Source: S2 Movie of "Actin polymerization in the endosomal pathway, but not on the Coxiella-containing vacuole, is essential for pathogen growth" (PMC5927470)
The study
Coxiella burnetii, the Q fever bacterium, replicates inside host cells in a large, phagolysosome-like compartment, the Coxiella-containing vacuole (CCV), which grows mainly by fusing with late endocytic vesicles. Filamentous actin had been reported around the CCV, and the authors test what it does there.

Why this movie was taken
To watch one living infected Vero cell (African green monkey epithelial), 3 days after infection, before and after adding latrunculin A (1 µg/ml), a drug that depolymerises filamentous actin. Three panels show the same field: left, LAMP1-GFP (green; labels lysosomes and the CCV membrane); middle, actin-RFP (red); right, merge (overlap yellow). Bacteria are not labelled. The label "LatA" is absent in the first frame and present in the last, presumably marking drug treatment. Spinning disk confocal, room temperature, 1 frame per min; the legend gives 15 min before the drug and 30 min after, which does not exactly match the file's 59 frames. No clock or scale bar is visible in the first and last frames.

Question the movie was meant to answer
Does latrunculin A change the actin signal, the LAMP1-positive vesicles or the CCV, and if so how, where and when?

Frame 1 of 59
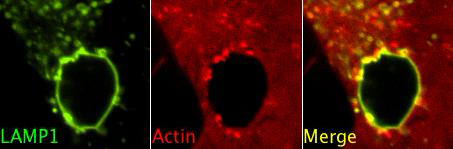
The Vero cell houses *Coxiella* in a single large vacuole, bounded by host membrane carrying LAMP1, a late endosomal and lysosomal glycoprotein. From other work, the CCV grows as late endocytic vesicles fuse with it, delivering membrane and lumenal contents. Branched actin on endosomes can shape membrane, help move vesicles, or either hinder or promote fusion. Latrunculin A sequesters actin monomers, so filaments that turn over should be lost; the experiment asks whether the vacuole and its supply of vesicles depend on them.

Before the drug, the CCV is intact and distended: LAMP1 forms a closed rim around a lumen that excludes cytosolic actin-RFP, and the unlabelled bacteria there cannot be seen. Actin does not coat the vacuole evenly. It gathers in discrete patches, probably filamentous, above the diffuse cytoplasmic signal, which likely includes much monomer. Most patches sit on the side facing the crowd of LAMP1 vesicles, with a few at the opposite end. Near them the CCV membrane is thickened and indented, whereas elsewhere it is mostly thin and smooth. These sites may be vesicles docked or fusing, or membrane deformed by actin; one frame cannot tell. Other actin puncta lie among the free vesicles.

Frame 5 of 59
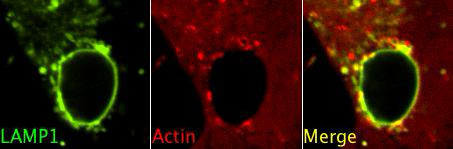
Still with no drug label, the actin patches on the CCV prove short-lived: they appear, shift or vanish between one-minute frames, so filaments there are probably assembling and disassembling continuously. That turnover should make them sensitive to latrunculin.

The membrane remodels with them. The jagged, actin-rich stretch facing the vesicle crowd loses most of its patches and relaxes into a smooth curve, which fits actin locally pushing or pulling on the membrane. Meanwhile LAMP1 membrane accumulates on the shoulder farther from the cell edge, from one small attached profile to a bright cluster with actin puncta, one ring-like, beside it. A thin LAMP1 tubule also projects from the opposite pole at frame 2, persists at frame 3 and is gone at frame 4, so the vacuole may be sending out membrane as well as receiving it.

The cluster is probably docked vesicles or tubules. No vesicle is clearly seen merging, and the lumen's cross-section stays within about 4%, so fusion remains unproven.

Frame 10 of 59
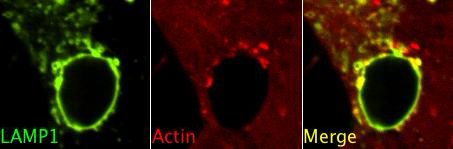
The untreated vacuole is being pulled on and is holding vesicles at its surface. At frame 6 its membrane is drawn to a sharp corner on the side away from the cell edge, with a thin LAMP1 tubule leaving the apex. The membrane between this corner and an actin patch near the far pole straightens, as a wall under tension would. A minute after frame 7 the tubule is gone, leaving a LAMP1 knob that then shrinks. No actin runs along the tubule, so a microtubule motor is a plausible puller, though microtubules are unlabelled.

The far-pole actin patches brighten, then fade by frame 8, and the membrane there smooths again. Meanwhile, LAMP1 vesicles with visible lumens rest against both shoulders facing the vesicle crowd, with actin patches beside them. This strengthens the docking interpretation of the earlier clusters. Actin may tether these vesicles or help them fuse, but none visibly merges and the lumen does not clearly enlarge.

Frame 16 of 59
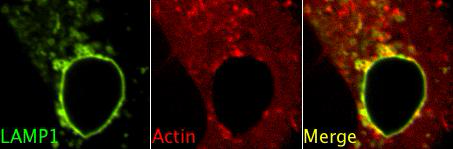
The CCV gathers LAMP1 membrane into large, lasting assemblies, still with no drug label. On the side nearest the cell edge, small docked profiles become a thick slab by frame 11. This compacts into a mass that sits on the shoulder until frame 15, with actin puncta beside it for much of that time. The mass outlives individual patches, so actin may gather or confine vesicles there, though the lumen keeps the same cross-section through frame 15 and fusion stays unproven.

At frame 13 a tubule leaves the opposite shoulder with actin at its base and along it, then retracts or breaks within a minute. Actin may therefore help form some tubules, unlike the earlier one. At frame 15 an actin punctum marks the far pole's corner, consistent with local pulling.

At frame 16 the CCV's cross-section is suddenly about a fifth larger while LAMP1 dims and the diffuse actin signal rises, so the optical section has probably moved closer to the vacuole's widest plane. Only small ring-like vesicles remain where the mass sat, but the mass may now lie out of plane, so its dispersal is not shown. CCV actin patches are still present with similar contrast to the cytoplasm.

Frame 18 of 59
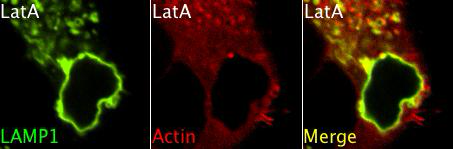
Latrunculin A appears to act abruptly: the label arrives, the cell collapses on one side, and the CCV loses its smooth, taut outline. Still untreated at frame 17, the vacuole has actin patches and docked LAMP1 vesicles. By frame 18 most patches are gone and cytoplasmic actin looks more even, as expected when filaments that turn over disassemble. One bright punctum persists on the CCV, as do puncta among the vesicles and along the retracted edge, with thick bundles there, so the loss is incomplete.

The broad cytoplasm opposite the original nearby edge has withdrawn almost to the CCV. The vacuole is now wavy and deeply notched beside the remaining bundles, and its cross-section is nearly a third smaller than a minute earlier. That is probably too fast for membrane traffic alone and fits squeezing: cortical support failed and the retracting cell compressed it. Lost perivacuolar actin, osmotic shock or a moved focal plane could contribute. LAMP1 membrane condenses on one shoulder, while ring-like vesicles remain free. The true drug delay is uncertain.

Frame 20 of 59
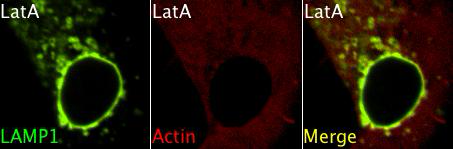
Latrunculin A has now removed nearly all visible filamentous actin, and the vacuole relaxes. The last bright CCV patch and the puncta among the vesicles are gone by frame 19, leaving an even, dimmer cytoplasm, probably mostly monomer. Only bundles beside the former notch persist, and these shrink to a fragment by frame 20, as expected if stable filaments disassemble more slowly.

The notch opens as the patches vanish, and the remaining angular corner rounds out a minute later, so lumenal pressure and membrane tension can shape the CCV without visible actin. Its cross-section returns to about its size in the first quarter-hour, so the squeeze was reversible. The withdrawn cytoplasm also re-expands. Residual actomyosin contraction probably squeezed the cell and vacuole before its filaments were lost, though recovery from the fluid addition or a focus shift could contribute.

The condensed LAMP1 mass loosens into separate ring-like vesicles, so actin might help compact them. LAMP1 profiles still line the CCV, and there are no fewer of them than at frame 18, so contact with the vacuole apparently survives without actin patches; no fusion is resolved.

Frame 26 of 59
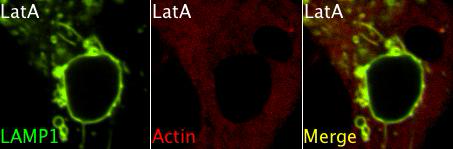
With filamentous actin still largely gone, the LAMP1 compartment now reorganises: vesicles collect on the CCV, thin tubules lengthen and the vacuole begins to shrink. One actin-RFP punctum, overlapping LAMP1 vesicles at frames 21 and 22, is almost gone by frame 23. By then, LAMP1 membrane forms two bulky masses on the side nearest the cell edge and another at the vesicle-facing pole. They persist through frame 26, with ring-like lumens still resolved in places, so neither holding vesicles at the CCV nor grouping them requires visible actin.

The CCV is drawn to a point under a projection at frame 23, and by frame 26 long LAMP1 tubules run near or from it, including one from the far pole, without actin along them. Meanwhile the lumen's cross-section falls by about 14% from frame 22, with the wall still sharp. The vacuole may be losing membrane through these tubules faster than it gains it, or losing fluid; some focus drift is possible. Microtubule motors probably pull the tubules. When branched actin is impaired on other endosomes, such pulling continues and tubules become exaggerated (PMC8047104).

A rounded actin-excluding area appears beside the CCV at frame 21 and reaches about a third of the CCV's cross-section by frame 25, without a LAMP1 rim. Growth this fast suggests a swelling vacuole or trapped pocket rather than the nucleus, though a moving focal plane could also reveal it.

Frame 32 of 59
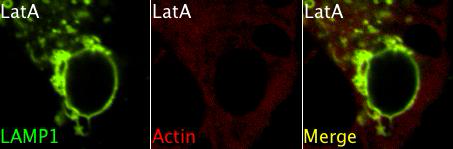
Without visible actin patches, the CCV carries more LAMP1 membrane on its surface while the vacuole itself continues to shrink. The two masses on the side nearest the cell edge join into one thick assembly by frame 29. By frames 31 and 32 it encloses a dark gap beside the still-continuous CCV wall, either a vesicle lumen or trapped cytoplasm. The lumen's cross-section is about 13% smaller than at frame 26 and a quarter smaller than at frame 22. That argues against net growth by fusion. Arriving vesicles may stall after docking, but some of the outside membrane could equally have come from the CCV itself, as tubules or buds; a drifting focal plane could add to the apparent loss.

Tubules still form and turn over. One leaves the far pole at frames 27 and 28. At frame 29 another runs from the assembly along the CCV and past that pole; by frame 31 only short pieces remain there. If it broke rather than left the focal plane, scission does not strictly need visible actin. A short tubule still draws that pole to a point at frame 32, so pulling persists, probably by microtubule motors. Actin-RFP stays diffuse and dims, perhaps through bleaching.

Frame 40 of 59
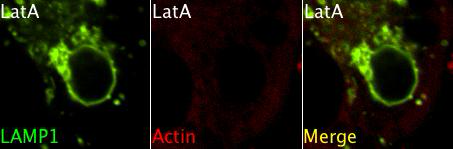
The vesicle supply keeps crowding against the CCV without visible actin filaments, yet the vacuole goes on shrinking. Its cross-section loses almost another quarter from frame 32 to 40, in both length and width, continuing a steady decline rather than starting one. That argues against net growth by fusion but does not exclude individual fusions. The free wall stays sharp, so real loss of membrane or lumenal fluid is likely; the vesicle-facing wall blurs and haze enters the lumen, so focus drift probably exaggerates it.

The docked LAMP1 assembly retreats from the far half of the CCV and condenses at the vesicle-facing shoulder. Its dark gap is still present at frame 37, but by frames 39 and 40 smaller ring-like profiles pack the mass. This suggests rearrangement of separate vesicles rather than their merger. More rings gather loosely at the adjacent pole.

The far-pole tubules shrink to a short spur at frame 33, then disappear, so actin loss does not lock the CCV into tubulation. The membrane turns faceted from frame 36, with small LAMP1 profiles at some corners; local pulling or lower membrane tension could explain this. Actin-RFP remains diffuse and fades further. The bright spot arriving at the cell's far margin is not CCV actin regrowth.

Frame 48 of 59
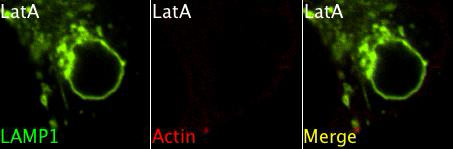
Without visible CCV actin patches, the vacuole rounds up again while vesicles remain held at its surface. Its cross-section widens by nearly a fifth in one minute at frame 44, when actin-RFP also drops about threefold and the vesicle-facing wall sharpens. A focus shift is therefore more likely than sudden fusion-driven growth, and part of the frame 40 shrinkage was focal. Even in this sharper plane, however, the CCV is about a third smaller than just before or just after the drug label, and it loses nearly another tenth by frame 48. Much of the shrinkage is therefore probably real.

Separate ring-like lumens pack the docked LAMP1 assembly through frame 43. By frame 47 it resolves into a dense block flush with the CCV wall and looser vesicles outside. These vesicles could be flattening or merging with one another, but none visibly opens into the CCV.

A small LAMP1 ring touches the opposite shoulder at frame 45. By frame 47 that membrane is thickened and notched, so fusion is possible, but sliding or departure fits equally well.

At frame 48 a fine LAMP1 tubule extends beside the assembly without visible actin, so tubulation persists. An actin-RFP punctum appears near distant vesicles, not on the CCV.

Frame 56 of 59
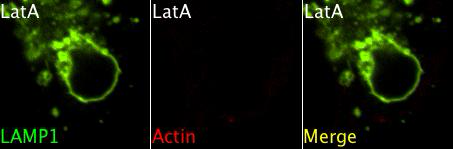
Vesicles stay docked without visibly entering the CCV, even long after its actin patches were lost. The assembly at the vesicle-facing shoulder is packed with separate small rings through frame 53. By frames 55 and 56 it is a row of bright, compact bodies above a lens-shaped profile flattened against the vacuole wall. Docked vesicles may be merging with one another or simply repacking, but LAMP1 membrane still separates them from the CCV lumen, whose cross-section drifts down slightly more. The far half of the wall stays almost bare, so the vesicles are confined to one side. This fits a block after docking, though it does not prove one.

The fine tubule is gone by frame 49. Small LAMP1 profiles come and go on the opposite shoulder, and by frame 56 the vacuole tapers toward the vesicle-facing pole, so local pulling or crowding probably still deforms it.

No actin patch is visible on the CCV, but the remaining actin-RFP is too faint to exclude weak regrowth. A bright RFP spot passes near the opposite shoulder at frame 50 and moves away; at frame 52 it lies inside a free LAMP1 ring, so it is probably engulfed, acid-resistant RFP rather than filaments. A second punctum stays in the cytoplasm beyond the far pole from frame 49 to 56, clear of the CCV wall; it has no clear LAMP1 ring, so its nature is uncertain.

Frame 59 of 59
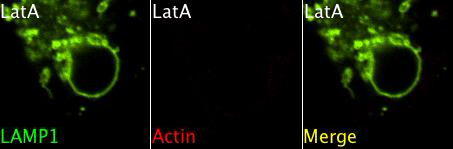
The CCV ends the movie still loaded with vesicles that have not visibly joined it. The taper at frame 56 relaxes within a minute, so that pull or crowding was transient. The free wall rounds smoothly without visible actin, while the vesicle-facing pole flattens. LAMP1 vesicles spread along this pole, and by frame 59 an elongated group of ring-like profiles lies on it. The lens-shaped profile on the adjacent shoulder keeps its dark interior, still walled off from the CCV lumen, which does not enlarge.

A free vesicle cluster beside that shoulder elongates and, by frame 59, trails a thin LAMP1 tubule, probably drawn out by a microtubule motor.

Overall, latrunculin removed the CCV's actin patches within about two minutes and left the vacuole intact, but its cross-section ended almost 40% below its steady size before the drug. Docked LAMP1 membrane became concentrated on one side rather than clearly more abundant. Vesicles staying outside a shrinking vacuole fit reduced fusion, and also fit continued loss of membrane or fluid. In the companion movie, sampled every 2 s at 37 °C without drug, a docked ring stays outside for over a minute and then becomes part of the CCV wall within about half a minute. One-minute frames could miss such an event, so a fusion block remains an inference.

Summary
The CCV is a large LAMP1-bounded vacuole that, from other work, grows by fusing with late endocytic vesicles. For about 17 minutes before the drug label (frames 1–17), short-lived actin patches form on its membrane, mostly facing the vesicle crowd. Vesicles dock nearby, the membrane bends, and thin tubules extend and vanish. The lumen's cross-section stays within a few per cent from frame 1 to 15; its jump at frame 16 is probably a focus shift.

At frame 18 the label appears, the cell retracts and the CCV is notched. Most actin patches are gone by then, and the last bright CCV patch by frame 19. By frame 20 the vacuole relaxes and the cytoplasm re-expands. From frame 23, LAMP1 vesicles form thick assemblies on the CCV, which later concentrate at its vesicle-facing shoulder and pole without visibly opening into it. LAMP1 tubules still form, lengthen and disappear. From frame 22 to about 41 the CCV shrinks steadily, and it ends rounder, with a cross-section almost 40% below that of frames 1–15.

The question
The movie answers partly. Latrunculin clearly removes actin patches from the CCV and the vesicle region within one or two minutes of the label (frames 17–19), with bundle remnants until about frame 20. RFP then fades almost to black, so late frames cannot exclude weak regrowth. The CCV survives with a closed LAMP1 rim but shrinks from about four minutes after the label. Docked LAMP1 membrane gathers on one side of the CCV for over 30 minutes. Its amount is not clearly greater than before: it rises by about a third relative to the dimming CCV wall, but not in absolute terms. The earlier mass (frames 11–15) vanishes at a probable focus shift, so docking times cannot be compared.

Reduced fusion after docking fits these changes. Elsewhere, cytochalasin D lowered late endosome–lysosome fusion in mouse yolk sac cells (PMC11498936). But no fusion is resolved before or after the drug, and in the companion movie, at 2 s per frame, a docked ring joins the CCV wall within about half a minute. With one cell, one-minute frames and no vehicle control, a fusion block remains inferred.

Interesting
First, the CCV shrinks after actin loss, having been steady before. Comparing planes soon after the two probable focus shifts (frames 16 and 44), it is still about a third smaller. It may lose membrane through tubules or buds, lose lumenal fluid, or relax from cytoskeletal pulling; some docked membrane may even have come from it. Confidence is moderate for shrinkage and low for its cause; timed z-stacks with a lumenal dye and a vehicle control would test it.

Second, LAMP1 tubules near or from the CCV look longest after actin loss (frames 26–29), yet shorten or vanish later. On other endosomes, motors keep pulling tubules when branched actin is impaired (PMC8047104). I am confident that tubules form without visible actin, but not about the mechanism. Nocodazole with latrunculin, plus a WASH or Arp2/3 inhibition test, would separate these roles.

Third, the cell and vacuole are squeezed at frame 18, when the CCV's cross-section is nearly a third smaller, then relax by frame 20. Residual actomyosin may contract before its filaments disassemble, suggesting that the CCV transmits cortical force. Confidence is moderate, since fluid addition could do this; vehicle controls and blebbistatin pretreatment would distinguish them.

